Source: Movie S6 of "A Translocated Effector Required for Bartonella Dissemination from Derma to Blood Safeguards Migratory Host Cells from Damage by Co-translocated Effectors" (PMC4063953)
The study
Bartonella are bacteria that inject a set of effector proteins (Beps) into host cells through a type IV secretion system. The authors study what one of these effectors, BepE of Bartonella henselae, does in host cells, using human umbilical vein endothelial cells (HUVECs), dendritic cells and infected rats.

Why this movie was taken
It is part of the description of where BepE is found inside cells. HUVECs were transduced with a lentivirus to make BepE fused to GFP; the caption mentions no infection. Green is GFP-BepE, the only marker shown. Transduced cultures can be mixed, so some cells may carry no GFP. The cells move randomly and were filmed live on an automated widefield-type microscope (ImageXpress Micro). Single panel. The printed clock (days:hours:minutes) runs from 00:00 to 001:12:45, which over 148 frames is about 15 min per frame. Scale bar 50 µm. Arrows were added by the authors to point at regions of interest.

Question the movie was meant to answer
Where in the cell is GFP-BepE, and does its distribution change over time as the cells move?

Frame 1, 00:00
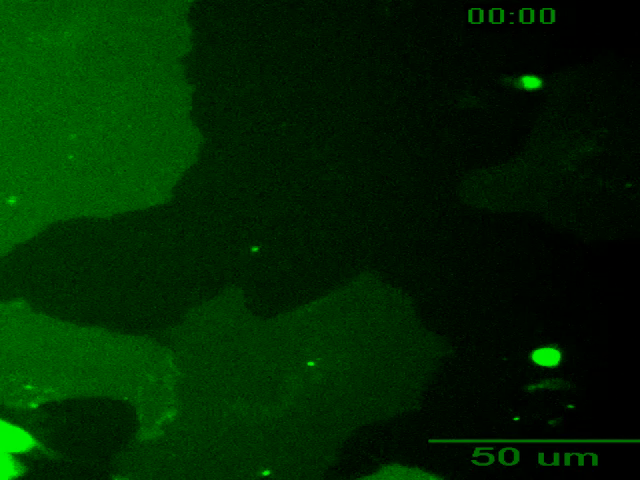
Human umbilical vein endothelial cells normally line a vessel as a thin, flat sheet. In sparse culture they crawl by pushing out actin-driven lamellipodia at the front and releasing adhesions and contracting with myosin at the rear. Here they make BepE themselves from a lentivirus, so the movie follows one effector without bacteria, the secretion system or the other Beps. BepE carries BID domains, which in other work direct Beps into the secretion system and, for some, to host membranes. The test is whether GFP-BepE stays evenly spread or gathers at particular sites as the cells move.

At the start, GFP-BepE fills several broadly spread cells almost evenly, with no clear nuclear shadow or continuous bright rim. In cells this thin, widefield imaging cannot separate plasma membrane from cytosol. Expression varies widely between neighbours, as expected when transduction differs from cell to cell; the dark areas may be GFP-negative cells or bare substrate. The clearest local enrichment is in the cell at lower left, where puncta and a grainy patch lie along its narrow curved extension, beside a dimmer neighbour. That could be a cell contact, a retracting rear, vesicles or simply thicker cytoplasm; one frame gives no direction of movement. The compact, very bright bodies are probably rounded or dying cells.

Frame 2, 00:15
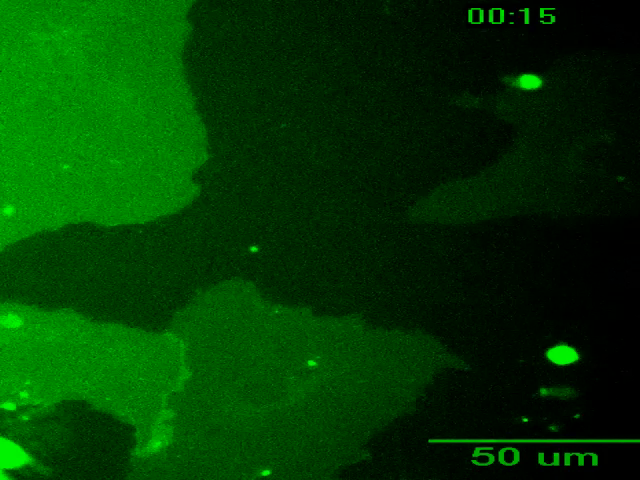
The endothelial cells are remodelling their edges within 15 minutes, and GFP-BepE now marks one border more distinctly. Where the lower-left cell meets its dimmer neighbour, the earlier grainy patch has become a narrow, uneven line that widens toward the tip of the extension. The same cell's other edges lack such a line, which favours something specific to the contact. BepE might be gathering on membrane there, but folded or overlapping lamellae would also add up to a brighter strip in widefield.

Elsewhere, the faint cell at right pushes a tapered protrusion roughly 10 µm toward the centre, fast enough for actin-driven lamellipodial growth. The dim neighbour loses its upper peak, fills out on one side and draws out a point on the other, so it reshapes without clear net travel. Neither advancing edge shows strong BepE enrichment. Puncta in the lower-left cell look larger and brighter, possibly vesicles; because all cells and the background brightened together, this is not evidence of new BepE synthesis.

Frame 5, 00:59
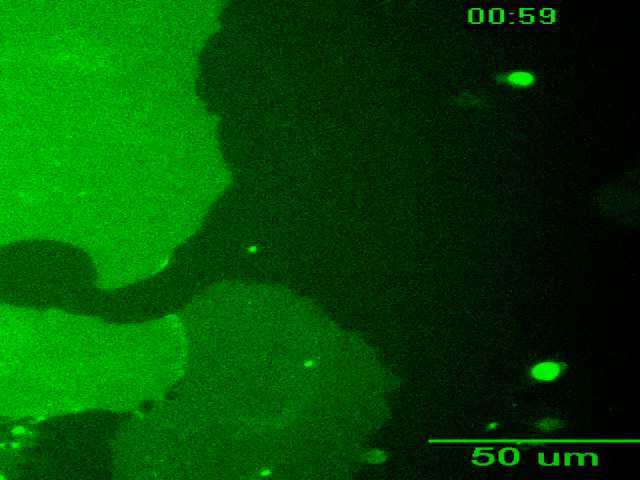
The endothelial cells spend this interval mostly withdrawing edges, and the BepE-rich extension of the lower-left cell is one of those withdrawn. It holds until 00:30, then by 00:44 it is pulled back into a rounded border. Thin GFP-BepE strands remain around small dark gaps, probably retraction fibres or adhesions not yet released, while the dim neighbour spreads into the vacated space. This makes a retracting tail more likely than a stable contact as the source of the earlier line. Myosin contraction probably drives it, and membrane folding could contribute to the signal.

Retraction alone does not predict enrichment: the dim neighbour loses its far point, and the faint right-hand cell collapses toward the field edge, fastest between 00:30 and 00:44, both without bright rims. Their low expression could hide one. The right-hand cell's earlier advance was therefore short-lived.

The upper cell meanwhile pushes a lobe about 25 µm toward the lower-left cell. A short BepE-bright arc appears on its flank at 00:59, perhaps a ruffle or local membrane recruitment.

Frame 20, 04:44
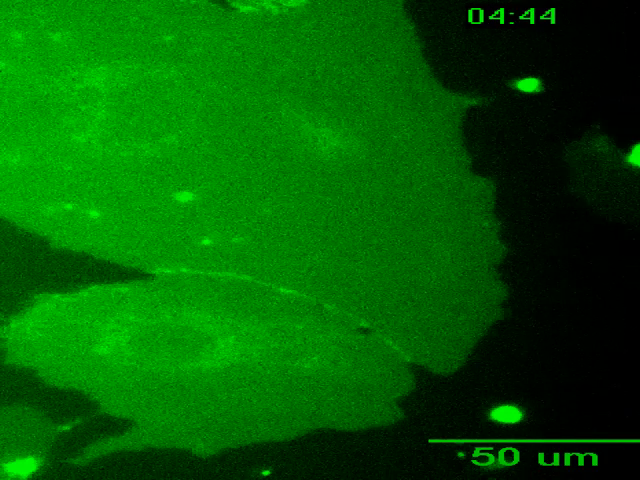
The endothelial cells are now migrating as neighbours, and GFP-BepE marks their shared border. The upper cell's front advances fairly steadily, about 65 µm in under four hours, probably by actin-driven lamellipodia, yet that free front never gains a continuous BepE-rich rim. A line appears at 01:30, when the upper cell touches the lower one. It breaks into beads around small gaps at 02:15, re-forms by 02:59 and then travels with both cells, thinner and patchier by 04:44. This corrects my earlier preference for a retracting tail: contact alone can produce the line. Junctional membrane recruitment would fit, but apposed or slightly overlapping lamellae from two expressing cells would also add signal.

The dim neighbour withdraws, leaving BepE-bright strands and puncta as its contact is pulled apart, so separating edges may enrich BepE too. The lower cell now shows a dimmer nucleus within a brighter surround, perhaps perinuclear membranes or simply thicker cytoplasm.

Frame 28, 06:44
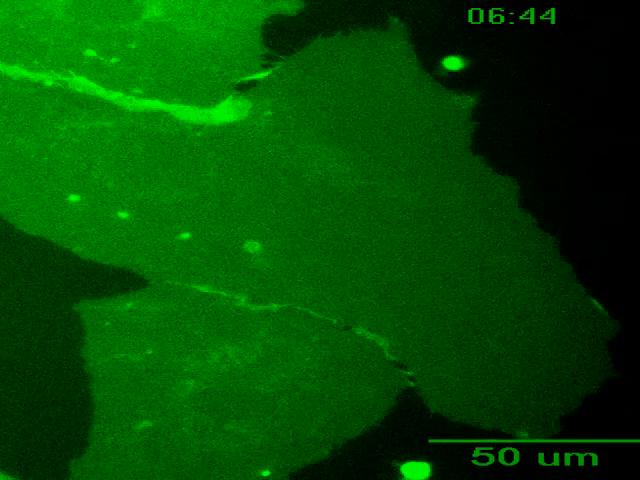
A third GFP-BepE endothelial cell follows the middle cell (the earlier "upper cell") into view, so the middle cell now has two BepE-marked borders. The follower advances and shifts the new border roughly 30 µm between 05:44 and 06:44, as the middle cell's own trailing corner starts to draw in. The border is beaded around small gaps until 06:29, then by 06:44 becomes a thick, intensely bright band. As it forms, the follower's edge peels away at one end, leaving strands across an opening gap. The band is brighter than the two flat lamellae added together, which weakens simple overlap. Tension may have buckled or folded the contact, but BepE recruitment to membrane could also contribute. The cells' overall dimming is display scaling, since the scale bar dims too.

The older border persists while its gaps shift, and the middle cell's front advances roughly 30 µm. That front shows only brief bright arcs, at 05:30, 05:59 and 06:44, probably ruffles. The lower cell sharply withdraws its far edge by 04:59 without a continuous bright rim, so retraction alone does not suffice.

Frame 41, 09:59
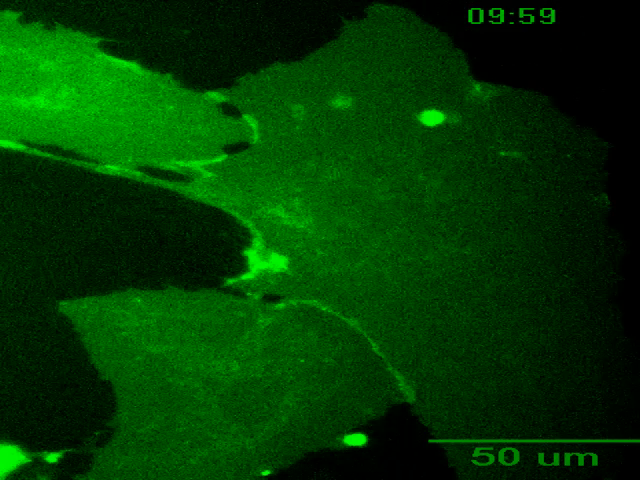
The middle endothelial cell completes a migration cycle: its front spreads while its rear holds on, then the rear lets go. The front advances steadily, roughly 25 µm along the free side, without a continuous BepE rim. The rear creeps forward until 09:29, then recoils about 30 µm by 09:59, probably as stretched adhesions fail under myosin tension. A narrow tail stays attached along the follower, so that junction still holds while much of the rear has released.

GFP-BepE now outlines the withdrawn margin and concentrates in a crumpled patch where the rear puncta had lain; those vesicle-like bodies may have been swept in. BepE-marked membrane could gather there, but compacted cytoplasm would also brighten. The rear end of the older border opens into gaps before the recoil, while the remaining contact keeps its line.

The follower's thick band thins to a fine line by 07:44, favouring a transient fold. Gaps later open along this border, leaving BepE-bright strands.

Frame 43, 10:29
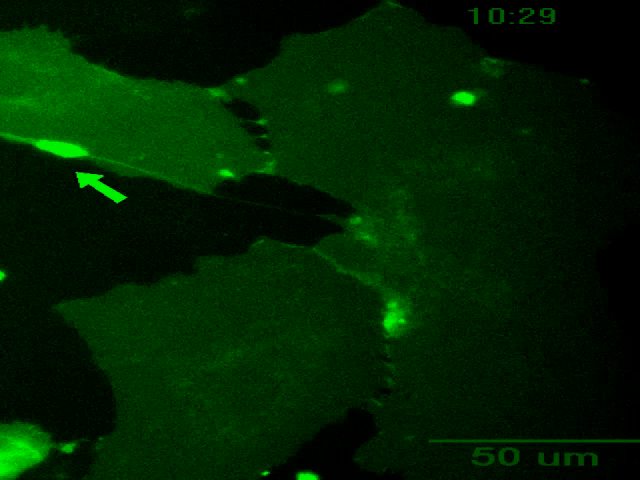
The middle endothelial cell is losing its tail. By 10:14 the ribbon along the follower has thinned to a thread strung between two BepE-rich swellings, one at the cell's rear and one further back. By 10:29 the thread is barely visible, and the far swelling, marked by the authors' arrow, has slid roughly 10 µm away from the cell body. The tail probably stretched until it pinched, and the remnant is recoiling toward an adhesion that still holds. Cytoplasm would pool there, but BepE bound to gathering membrane would also concentrate.

The follower's contact opens at the same time, leaving BepE-bright beads between widening gaps.

The lower cell pushes a lobe into the vacated space, with a BepE line mainly where it meets the middle cell. The crumpled patch travels with that rear and persists as a granular cluster, favouring vesicles or folded membrane over briefly compacted cytoplasm. The overall dimming is display scaling.

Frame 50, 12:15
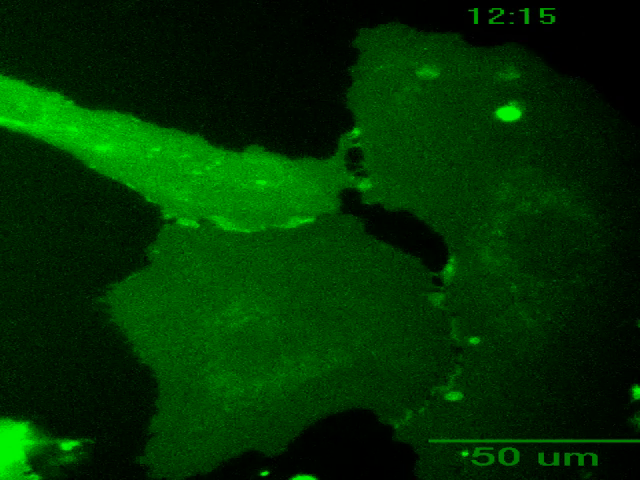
The endothelial cells rebuild contacts as the middle cell's tail disappears. Its thread still spans the gap at 10:44, so it had not clearly pinched off at 10:29; the swelling leaves view by 10:59, and the thread is gone by 11:29. The lower cell meets the follower around 10:59, and GFP-BepE lines that new border by 11:29. Because this pair had no shared border before, it strengthens the link between BepE enrichment and contact.

Broad, even strips along the lower cell's borders at 10:44 and 11:44 probably are overlapping lamellae. The narrower follower border is also brighter than either cell, but at 11:29 it stays below the two cells' signals added together, so overlap, membrane recruitment and folding all remain possible.

The middle cell's granular cluster spreads and disperses by 11:29, leaving puncta, so it was not lasting. The follower narrows and gains elongated BepE-rich bodies at 11:44, perhaps vesicles or tail remnants. Meanwhile, a gap widens where the three cells meet, and the lower cell withdraws its far point without a bright rim.

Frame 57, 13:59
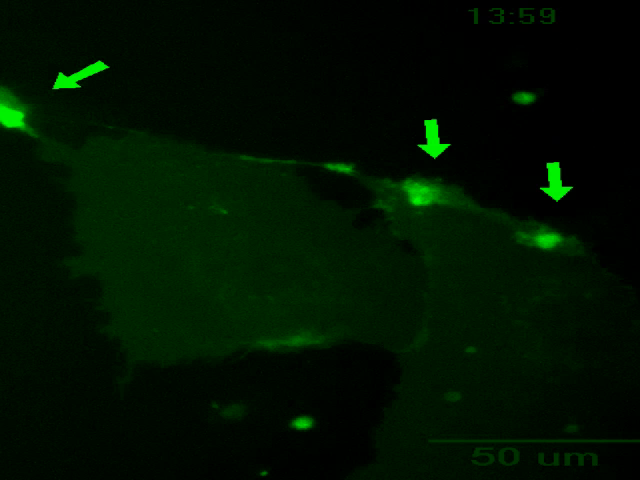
The follower and the middle endothelial cell let go of each other and withdraw in different directions, and GFP-BepE gathers in both withdrawing ends, as the authors' arrows mark. The follower's end stays broadly attached to the middle cell until 12:59. By 13:29 it has collapsed about 45 µm into a very bright mass, tethered to the middle cell by a thread, and by 13:59 the mass is leaving view and the tether has probably parted from it. Fine fibres the follower leaves across the lower cell shrink to puncta, probably adhesion remnants.

The middle cell then withdraws its upper lobe, fastest after 13:44 (roughly 30 µm in 15 minutes), and two BepE-rich patches form along the withdrawn edge. Failing adhesions and myosin contraction would explain these speeds. Thickened cytoplasm must contribute, but BepE on gathered membrane remains possible.

The lower cell also keeps a BepE-rich strip on its withdrawn free edge from 13:29, while its border with the middle cell closes into a faint line. Visible contact is therefore not required, and retraction matters more than I allowed. A round bright body that had lain over the middle cell stays behind as the margin passes it, so it was extracellular.

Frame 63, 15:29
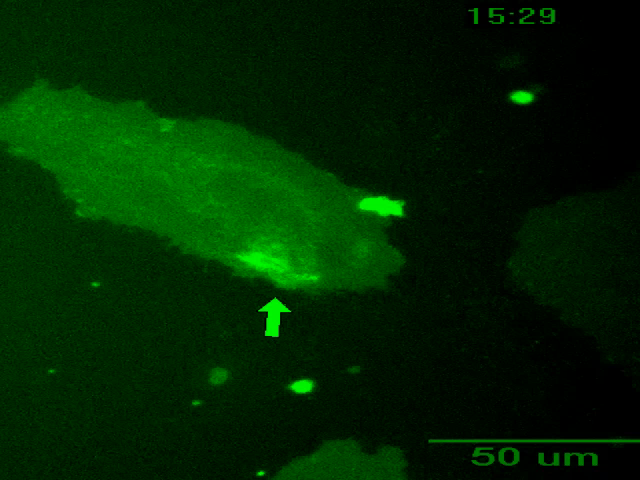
The middle endothelial cell completes its rear release, carrying GFP-BepE at the receding edge. Its two patches compact by 14:14, then recoil roughly 20 and 40 µm by 14:29, and the margin withdraws about 30 µm more by 14:44, as its contact with the lower cell tears into strands. By 14:44 the patches form one elongated streak, which breaks into puncta as the cell retreats out of view. Myosin tension against failing adhesions is the probable driver.

The tether left between the follower and the middle cell now lies along the lower cell's margin. It stretches as the middle cell recoils, parts from it by 14:44 and shortens into an intensely bright remnant. A recoiling strand rounds up and thickens, so its brightness does not by itself place BepE on membrane, and which cell it came from is unclear.

The lower cell narrows and extends in the direction the follower left, without a bright front. Its opposite margin withdraws about 30 µm; the BepE strip compacts there, as arrowed, then splays into fold-like streaks by 15:29 while that end re-spreads. Enrichment thus follows retraction and outlasts contact. The later overall brightening is display scaling.

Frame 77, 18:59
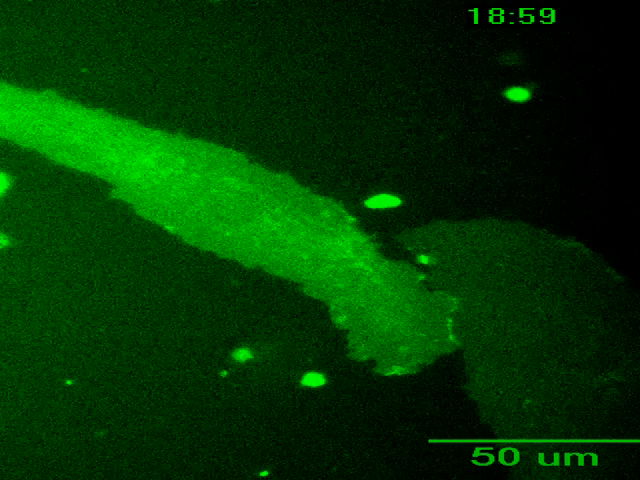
The lower endothelial cell re-spreads the end it had been withdrawing, and its BepE patch disperses as it does so. By 15:59 the streaks have blurred into a broader zone, and by 16:44 little remains. This fits unfolding of gathered membrane or thinning of compacted cytoplasm.

A faint cell advances to meet that end, and by 16:44 GFP-BepE marks their contact as a thin arc. As gaps open, the line breaks up, then sharpens into beads by 18:59. The line outshines both cells, but at 16:44 and 18:59 its excess over the brighter cell is no larger than the faint partner's own signal. Simple overlap therefore remains possible beside membrane recruitment or a folded edge.

From 17:14 to 18:29 the cell narrows to a taper without regaining the patch, so retraction does not always concentrate BepE. The tip then splays again, probably by renewed protrusion, while still touching its neighbour.

The intensely bright remnant ends up outside the retreating margin, so I no longer count it as evidence for BepE on the membrane of a living cell. The overall brightening is partly display scaling.

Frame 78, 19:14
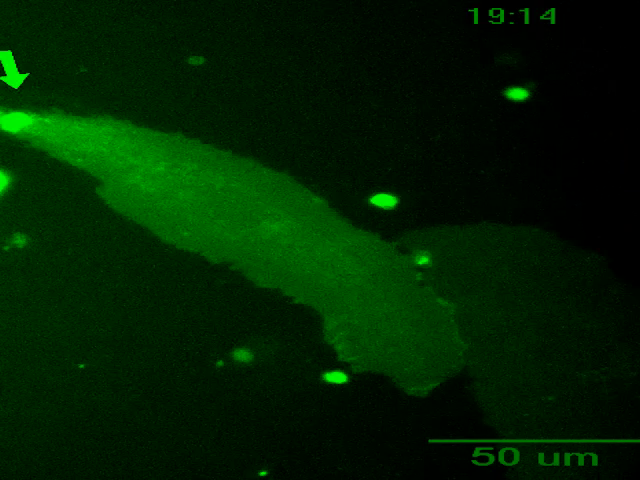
The lower endothelial cell is now drawing in the end opposite its faint neighbour, and GFP-BepE appears there as an intense, compact mass, marked by the authors' arrow. Within 15 minutes this broad arm narrows to roughly half its width at the field edge, probably as adhesions fail under myosin tension. Meanwhile the formerly trailing end spreads about 8-10 µm with no bright rim. The cell thus appears to be reversing its polarity, with BepE enrichment switching to the new rear.

The mass is far brighter than the surrounding taper even though the rest of the cell is dimmed by display scaling. Compacted cytoplasm must contribute, while BepE on gathered or internalised membrane could add to it. A rounded body lying on the cell is also possible, and the rest of the tail is out of view.

The beaded contact line fades to a faint edge as that end spreads, more than dimming alone readily explains, so some of it was probably folded membrane.

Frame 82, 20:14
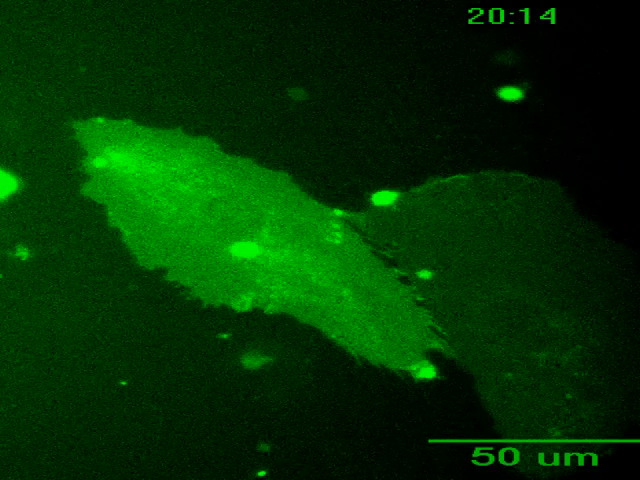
The lower endothelial cell finishes releasing its stretched arm, then re-spreads there. By 19:29 the BepE-rich mass at its end has recoiled about 25 µm, probably as adhesions failed under myosin tension, leaving a thin spindle and retraction fibres behind. The mass travels with the new margin, elongates by 19:44 and breaks into a diffuse patch with a punctum as the edge pushes out again by 19:59. This second dispersal during re-spreading favours gathered membrane or compacted cytoplasm over a stable organelle, and makes a separate rounded body unlikely.

The polarity reversal I proposed was not sustained: the opposite end draws into a narrow tip by 19:59, which retracts roughly 20 µm by 20:14 with a BepE-bright knot. Meanwhile the faint neighbour advances its free edge about 23 µm, gaining only a thin bright arc, as their contact opens into strands.

The compact body over mid-cell came from outside the margin, crossing some 30 µm in 15 minutes, so it is probably loose debris rather than new BepE enrichment.

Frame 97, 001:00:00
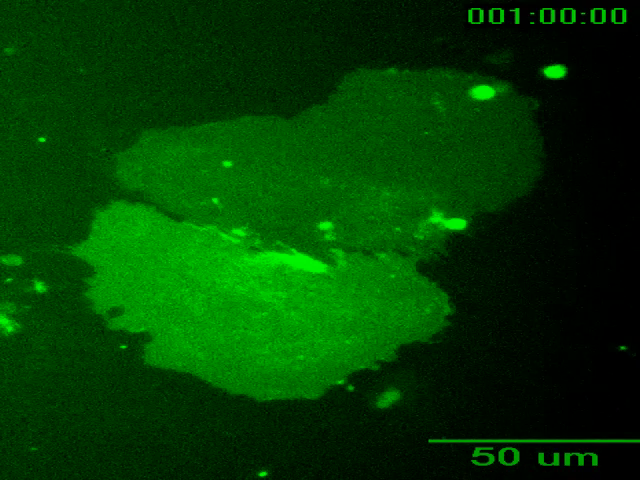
The two endothelial cells turn their shared contact into a common rear and spread away from it. The lower cell first retracts its narrow tip by 20:59, leaving BepE-rich streaks and an arc along the withdrawn margin. A fresh lamella grows beyond the arc, which fades by 22:44. The cell then widens, its free side advancing about 25 µm without a continuous bright rim by 24:00. The faint neighbour spreads along it by roughly 60 µm, also rimless.

Along the contact, GFP-BepE forms a fine line by 21:59, then coarser strips and an elongated mass by 23:30 as the neighbour's tail withdraws sharply. By 24:00 gaps and strands separate the cells, probably as myosin tension pulls on remaining adhesions. Contact inhibition of locomotion could explain the divergence.

The faint cell also gains a grainy patch on its withdrawing edge around 21:29, so enrichment there is not confined to high expressors. The mass began as a compact body, so adherent debris may contribute, but its later fold-like streaks favour gathered membrane.

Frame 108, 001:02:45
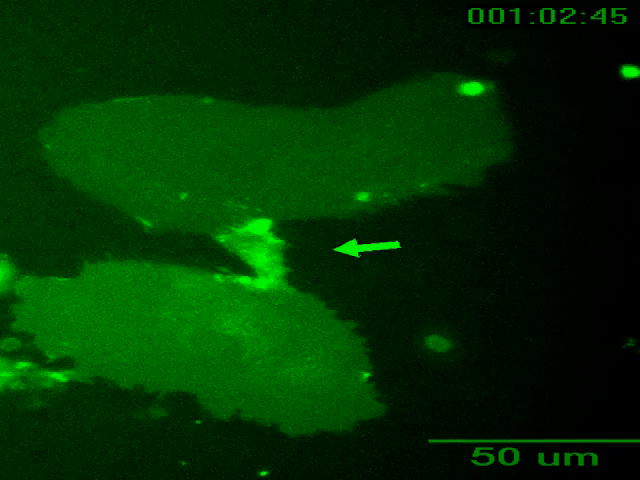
The lower endothelial cell detaches from its neighbour in stages, and each release gathers GFP-BepE. The contact opens from one side by 00:31. The earlier mass spreads into a diffuse patch by 01:29, favouring gathered membrane over debris. The cell keeps a lobe against the neighbour, with a ragged BepE-bright edge, so the divergence is interrupted.

Its free corner narrows to a point with no enrichment at 01:29. Streaks appear there as it retracts at 01:45, and by 02:00, after roughly 25 µm of recoil, a bright patch lies at its base. Enrichment thus accompanies withdrawal here, not stretching into a taper.

By 02:45 the lobe has become a narrow bridge still held by the neighbour, as arrowed, probably under myosin tension. It is intensely bright although display scaling dims the cells. Compacted cytoplasm must contribute, but BepE on folded membrane remains possible. Both cells meanwhile extend elsewhere without continuous bright rims, keeping BepE enrichment rear-biased.

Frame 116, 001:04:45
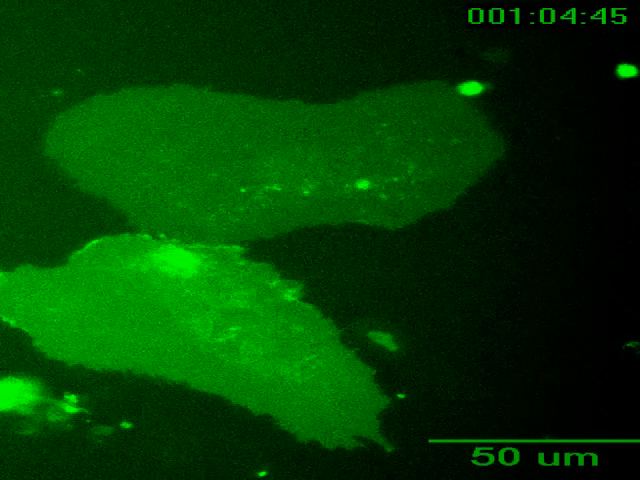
The lower endothelial cell frees its bridge from the neighbour and pulls it in, concentrating GFP-BepE at the released site. The bridge pinches into a dumbbell at 03:00; by 03:15 its far end has recoiled roughly 25 µm and the material forms one compact mass on the lower cell's margin, as arrowed, so that cell owned most of it. Failing adhesions under myosin tension probably drove the release.

Beside it, the same cell spreads back onto the neighbour by 03:30, with only a thin, patchy BepE line at their renewed contact. The separation I linked to contact inhibition was therefore not lasting.

The mass persists for about an hour, sliding roughly 25 µm along the margin, then softens at 04:45 as a lamella grows past it. That again favours gathered membrane or thick cytoplasm that can unfold. Fine wavy streaks in the cell's interior suggest folds or membrane carriers.

The neighbour's edge also spreads beyond its BepE puncta, leaving them inside as a row, and those that can be counted rise from about three to about nine. They could be vesicles from the earlier withdrawal or newly forming ones.

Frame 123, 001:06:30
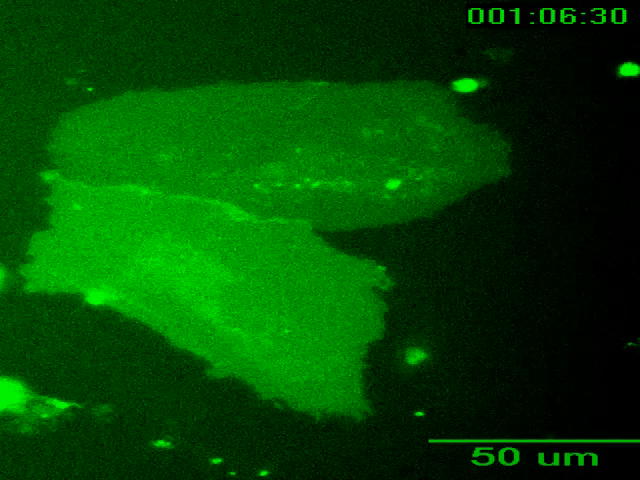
The lower endothelial cell releases a second arm, away from its neighbour, and GFP-BepE gathers at the recoiled margin. The arm reaches the field edge at 05:29 without a bright rim; by 05:45 it has pulled in at least 10 µm, leaving retraction fibres and an intense compact mass that was absent 15 minutes earlier. Adhesion failure under myosin tension is the likely cause. A ragged lamella regrows about 5 µm by 06:15 and the mass shrinks, again consistent with gathered membrane or cytoplasm unfolding. The earlier mass near the contact disperses by 05:29. Withdrawal is not sufficient, though: the cell's far tip pulls back roughly 10 µm without enrichment.

The contact, meanwhile, lengthens and shifts roughly 20 µm into the neighbour's territory. Its beads merge into a BepE line that is thinner by 06:30, while the cell's spreading free side lacks a continuous rim. This favours contact-associated recruitment or overlap over retraction alone.

The neighbour keeps its row of puncta but also gains dimmer ones away from it, toward its free end, from about 05:29; countable puncta rise from about eight to about sixteen by 06:15. This fits a growing vesicle population rather than only material left by the earlier withdrawal.

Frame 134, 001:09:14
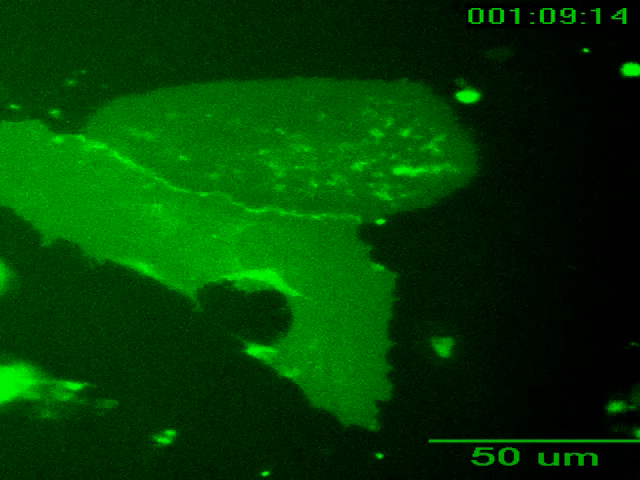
The lower endothelial cell stretches along its neighbour until the opposite margin gives way, and GFP-BepE gathers where that margin fails. One end advances at least 20 µm past the neighbour by 09:14 without a bright rim. From about 07:59 the contact-free margin smooths into a taut concave edge with a thin BepE strip. At 08:59 a jagged BepE-rich fold appears roughly 20 µm inside this margin while the edge itself still holds; by 09:14 the lamella between them has collapsed, leaving a notch about 20 µm deep. The fold lines one side of the notch, a second wedge lies at the other, and pointed corners remain, probably still adherent. Local adhesion failure under myosin tension would explain the collapse, and gathered membrane or thickened cytoplasm the enrichment. Because strip and fold preceded the collapse, tension may already gather BepE.

The contact lengthens as a nearly continuous BepE line, without any sharp withdrawal there.

In the neighbour, puncta keep multiplying and scatter, from roughly a dozen to about thirty countable by 07:30-08:31, and by 09:14 some form elongated bodies, perhaps mobile or tubulating endosomes. That cell's nearby edge retracts roughly 8 µm without a bright rim.

